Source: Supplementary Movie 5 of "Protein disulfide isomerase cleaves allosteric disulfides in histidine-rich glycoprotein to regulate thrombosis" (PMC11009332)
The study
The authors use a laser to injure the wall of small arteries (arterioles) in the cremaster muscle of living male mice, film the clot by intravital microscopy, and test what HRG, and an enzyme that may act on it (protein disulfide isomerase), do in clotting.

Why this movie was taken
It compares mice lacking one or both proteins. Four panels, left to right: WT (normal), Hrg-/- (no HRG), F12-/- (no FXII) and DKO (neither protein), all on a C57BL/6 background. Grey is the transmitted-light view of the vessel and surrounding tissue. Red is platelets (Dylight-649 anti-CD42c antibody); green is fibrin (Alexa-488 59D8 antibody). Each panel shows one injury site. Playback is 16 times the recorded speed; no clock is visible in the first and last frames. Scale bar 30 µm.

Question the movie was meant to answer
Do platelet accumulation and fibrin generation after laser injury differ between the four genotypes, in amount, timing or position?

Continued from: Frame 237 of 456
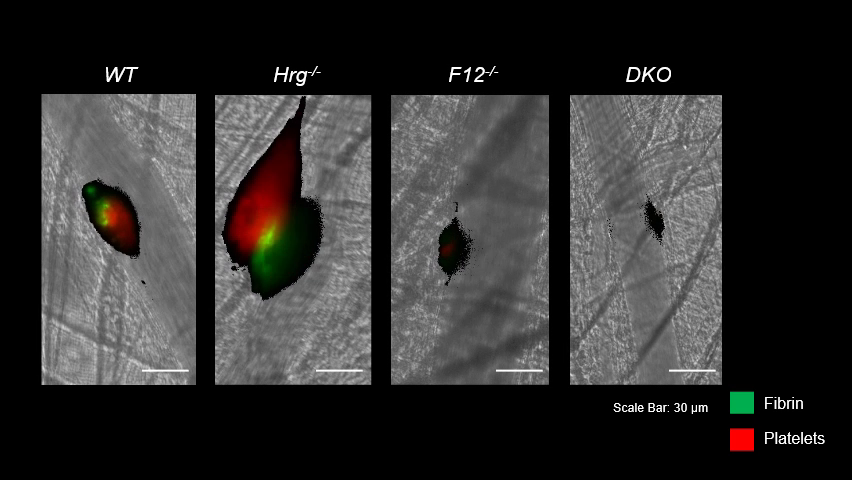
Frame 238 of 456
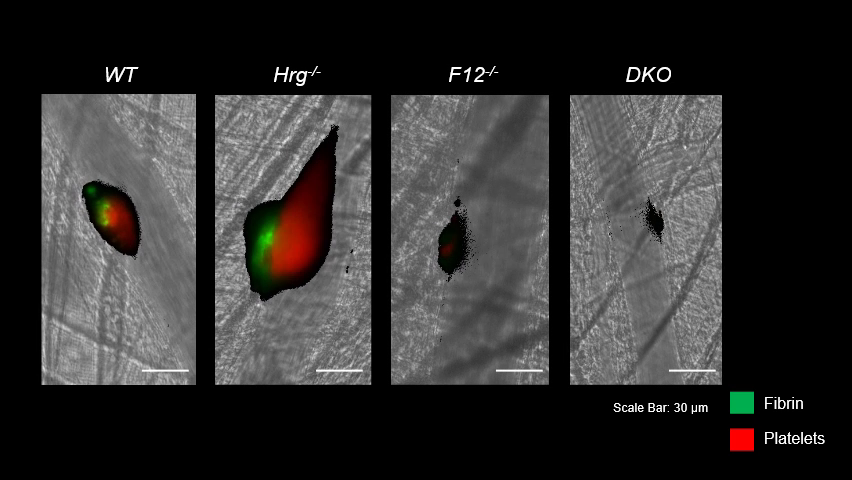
The Hrg-/- thrombus is again a fibrin-rich base at the injured wall with its platelet head in the lumen, so the clot held together and the previous jump was not a rearrangement. The head returns as one teardrop across the same 27 µm while the fibrin stays where it was. Living platelets could not cross a wall and return this fast, which strongly supports tissue movement between the two label exposures. The dim fibrin signal over the head's footprint has the same strength now that platelets overlie it as when they were displaced, so it belongs to that place in the fibrin image rather than to the jolt. Whether it is sparse fibrin inside the head or haze from the bright base remains open. A few tiny, weakly labelled patches near the opposite wall are probably small platelet aggregates, but their origin is unclear.

The F12-/- remnant thickens at one end, with faint CD42c signal and a separate patch just beyond, consistent with continued unstable tethering. WT's downstream patch is gone but its core is unchanged; DKO does not meaningfully change.

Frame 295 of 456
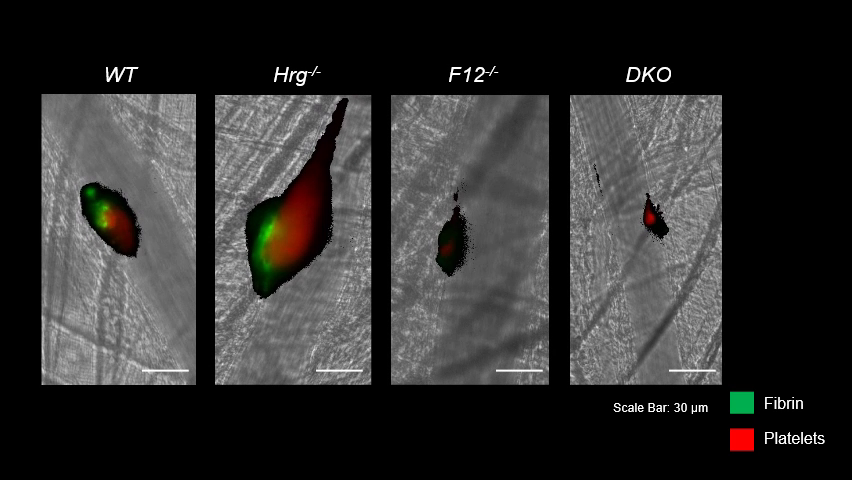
The DKO arteriole is capturing platelets again. Its weak deposit shows only faint CD42c traces until late in the interval, when a small, bright platelet focus appears without detectable fibrin and weakly labelled patches form along the opposite wall. The injured surface has therefore not become inert without HRG and FXII; retention is still unproven, since earlier foci were lost.

In Hrg-/-, flow draws the platelet head into a tail that extends out of view and later thins and shortens, while the head narrows and dims. The tail's long survival suggests that many platelet bonds hold under stretch, though net loss continues. Fibrin gradually lengthens along the platelet border and overlaps it slightly more, which fits continued polymerisation or platelets compacting against the base.

WT briefly bulges and extends a short tail, then loses both; its core dims while its fibrin spots and lobe gain signal. F12-/- keeps its dim remnant with an unstable strand, and its very faint fibrin creeps upward while its platelets hold level. Fibrin is thus outlasting or outpacing platelets in all three vessels that hold a core, most strongly where FXII is present.

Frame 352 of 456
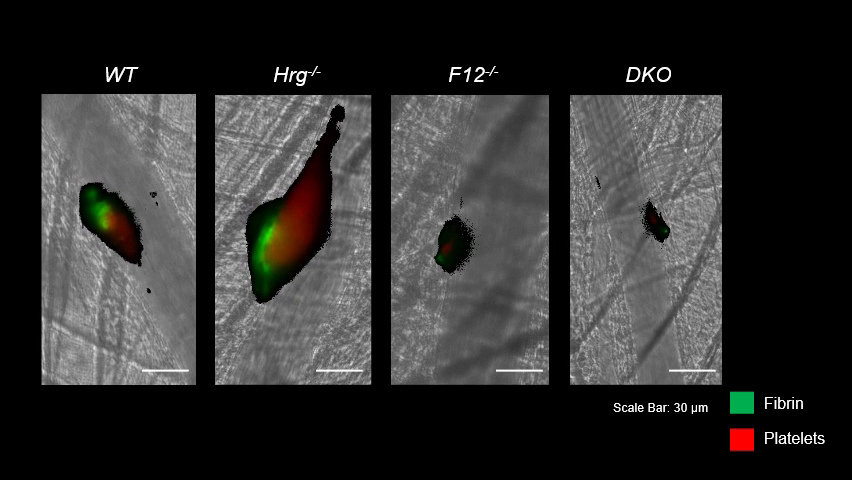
The DKO clot now makes a small amount of fibrin even as it loses platelets again. Its platelet focus broadens briefly, then dims and shrinks to a faint remnant, shedding CD42c-positive patches beyond its end on the way, so capture again ends in poor retention. As it fades, a tiny fibrin spot appears at the deposit's far end and persists. Some thrombin is therefore being formed without FXII, probably through tissue factor. F12-/- also develops a fibrin spot at its wall edge, which strengthens steadily as its strand breaks up and mostly disappears. The difference from the two FXII-bearing vessels therefore looks like one of amount and delay rather than of presence.

In Hrg-/-, the head slowly dims while its tail thins, frays and ends in a bead, probably platelets close to detaching. Fibrin overlaps the platelet border more broadly, suggesting polymerisation into the sheltered inner head or compaction, although focus varies. WT keeps its fibrin-bearing core, while small patches come and go downstream and along the opposite wall, consistent with continued shedding or brief tethering.

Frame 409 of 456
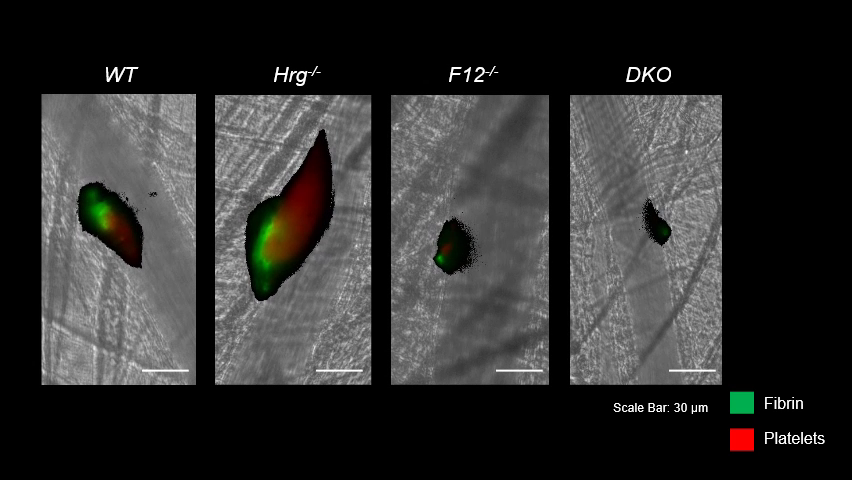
Fibrin is now the part of the clot still growing where FXII is missing, while little new platelet recruitment occurs anywhere. The F12-/- fibrin spot at the wall edge more than doubles in brightness as its strand is lost but for brief patches, which strengthens the case for slow, FXII-independent thrombin generation. DKO's fibrin spot also brightens, with a dip and blurring at the very end, while its platelet trace fades almost completely. Fibrin there is being made beside very few platelets, so thrombin may depend more on the injured wall than on a platelet surface.

In Hrg-/-, the bead at the tail's end is lost, but the tail does not simply wear away: it shortens and fragments, lengthens again, then is lost, leaving a pointed, slightly dimmer platelet head. Shear probably keeps drawing out weakly bonded platelets and snapping them off, while the fibrin-rich base stays attached. Its total fibrin signal barely rises, so fibrin there is nearing a plateau.

WT's core is stable and gains a little fibrin. Downstream patches vanish, but one on the opposite wall repeatedly occupies the same site, so that one is probably a firmly adherent aggregate rather than a passing fragment.

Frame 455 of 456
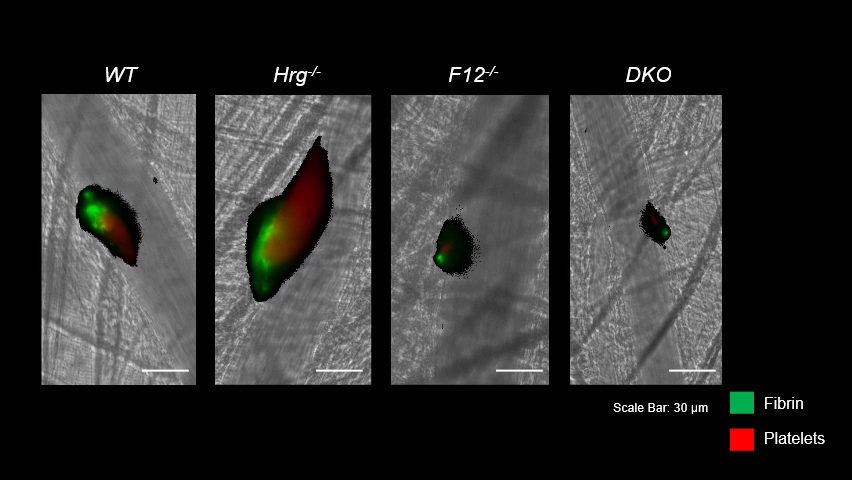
The clots end as anchored cores whose platelet margins are still being pulled at by flow, but their fibrin has not finished forming. Fibrin signal still rises in WT, F12-/- and DKO, while the Hrg-/- base, built much earlier, has levelled off. WT draws out a thin tail that lengthens, then detaches or retracts, leaving its core and brightening fibrin spots in place. The opposite-wall patch holds its site, as expected of a firmly adherent aggregate. In Hrg-/-, the pointed tip shortens slightly.

DKO regains a faint CD42c focus early and keeps it, and its fibrin spot is sharp and brighter than before, so its dip at frame 409 was probably a temporary focus effect rather than fibrin loss. Thin patches along its opposite wall appear late and mostly vanish, consistent with brief platelet tethering. F12-/- keeps its small core, and its wall-edge fibrin spot brightens further.

At these sites, Hrg-/- retains the most displayed platelet and fibrin signal, WT less, F12-/- much less and DKO least. This fits HRG restraining FXII-driven amplification of thrombin that can start without FXII, but single injuries with staggered starts, one of them in a vessel that had constricted, cannot establish it.

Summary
Intact endothelium keeps platelets quiet and restrains thrombin, and all four arterioles begin clear (frame 1). Deposits start near frames 20–24 in Hrg-/-, F12-/- and DKO and near frame 36 in WT. Injury times and recording rate are not shown, so real times are not given. The DKO arteriole also constricts, from about 30 to 15 µm by frame 35, and regains near-resting width only around frame 200.

Platelets then build a shell that flow repeatedly stretches and sheds. In Hrg-/-, separate foci fuse into a large head (frame 64) that grows in phases until about frame 190, then loses about 70% of its platelet signal, largely through shed pieces and a drawn-out tail. Fibrin appears at its wall end by frame 64 and builds into an anchored base. WT forms a smaller platelet core that peaks near frame 145, with fibrin spots clear by frame 230. The F12-/- platelet mass peaks at frame 52, at about two thirds of WT's later maximum, then shrinks to a remnant by frame 88. DKO captures platelets repeatedly but keeps few. Both develop small fibrin spots from about frames 310–330 that are still brightening at the end.

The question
The movie answers it partly. In amount, Hrg-/- ends with the most platelet and fibrin signal, WT less, F12-/- much less and DKO least, assuming the panels share a display scale. In position, fibrin lies on the wall side and platelets toward the lumen in WT and Hrg-/-; F12-/- has a wall-edge fibrin spot and DKO one at an end of its deposit. In timing, starts are unmarked, but fibrin reaches half its final signal near frame 128 in Hrg-/-, 219 in WT, 361 in F12-/- and 371 in DKO. The pattern fits HRG restraining FXII, since losing FXII removes the excess. One injury per genotype cannot establish that. In the paper's Supplementary Movie 4, one F12-/- injury with control siRNA builds a much larger, fibrin-rich clot than the F12-/- one here, so single injuries vary widely.

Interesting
1. Without FXII the first platelet mass forms well but is not kept, and fibrin comes late (frames 52–88 and 310–455). In this injury model, mice with poor fibrin deposition also reach a normal maximum and then fail to hold it, and blocking thrombin in normal mice reproduces this (PMC6899896). Early fibrin may thus anchor the thrombus. My confidence is moderate for the pattern, lower for the cause. Adding thrombin locally, or restoring FXII, across many matched F12-/- injuries would test it.

2. DKO ends with less than F12-/-, and in Supplementary Movie 4 HRG knockdown in F12-/- mice also leaves the smaller clot. HRG can neutralise heparan sulfate, which otherwise helps antithrombin block thrombin (PMC6148461); losing HRG could therefore lower thrombin once FXII is gone. But both of these small clots sit in arterioles that visibly narrowed, so altered flow or a different injury could do the same. My confidence is low. Measured shear and antithrombin imaging, with and without a vasodilator, would separate these.

3. At frame 237, tissue movement between label exposures lifts the Hrg-/- platelet image off the fibrin image and shows dim fibrin signal over the head's former footprint, at the same strength as before and after. It is not spill-over from the platelet label, but may be sparse fibrin reinforcing the head, out-of-focus light or nonspecific antibody. My confidence is low. Simultaneous-channel confocal stacks with a control antibody, or electron microscopy of fixed clots, would decide.

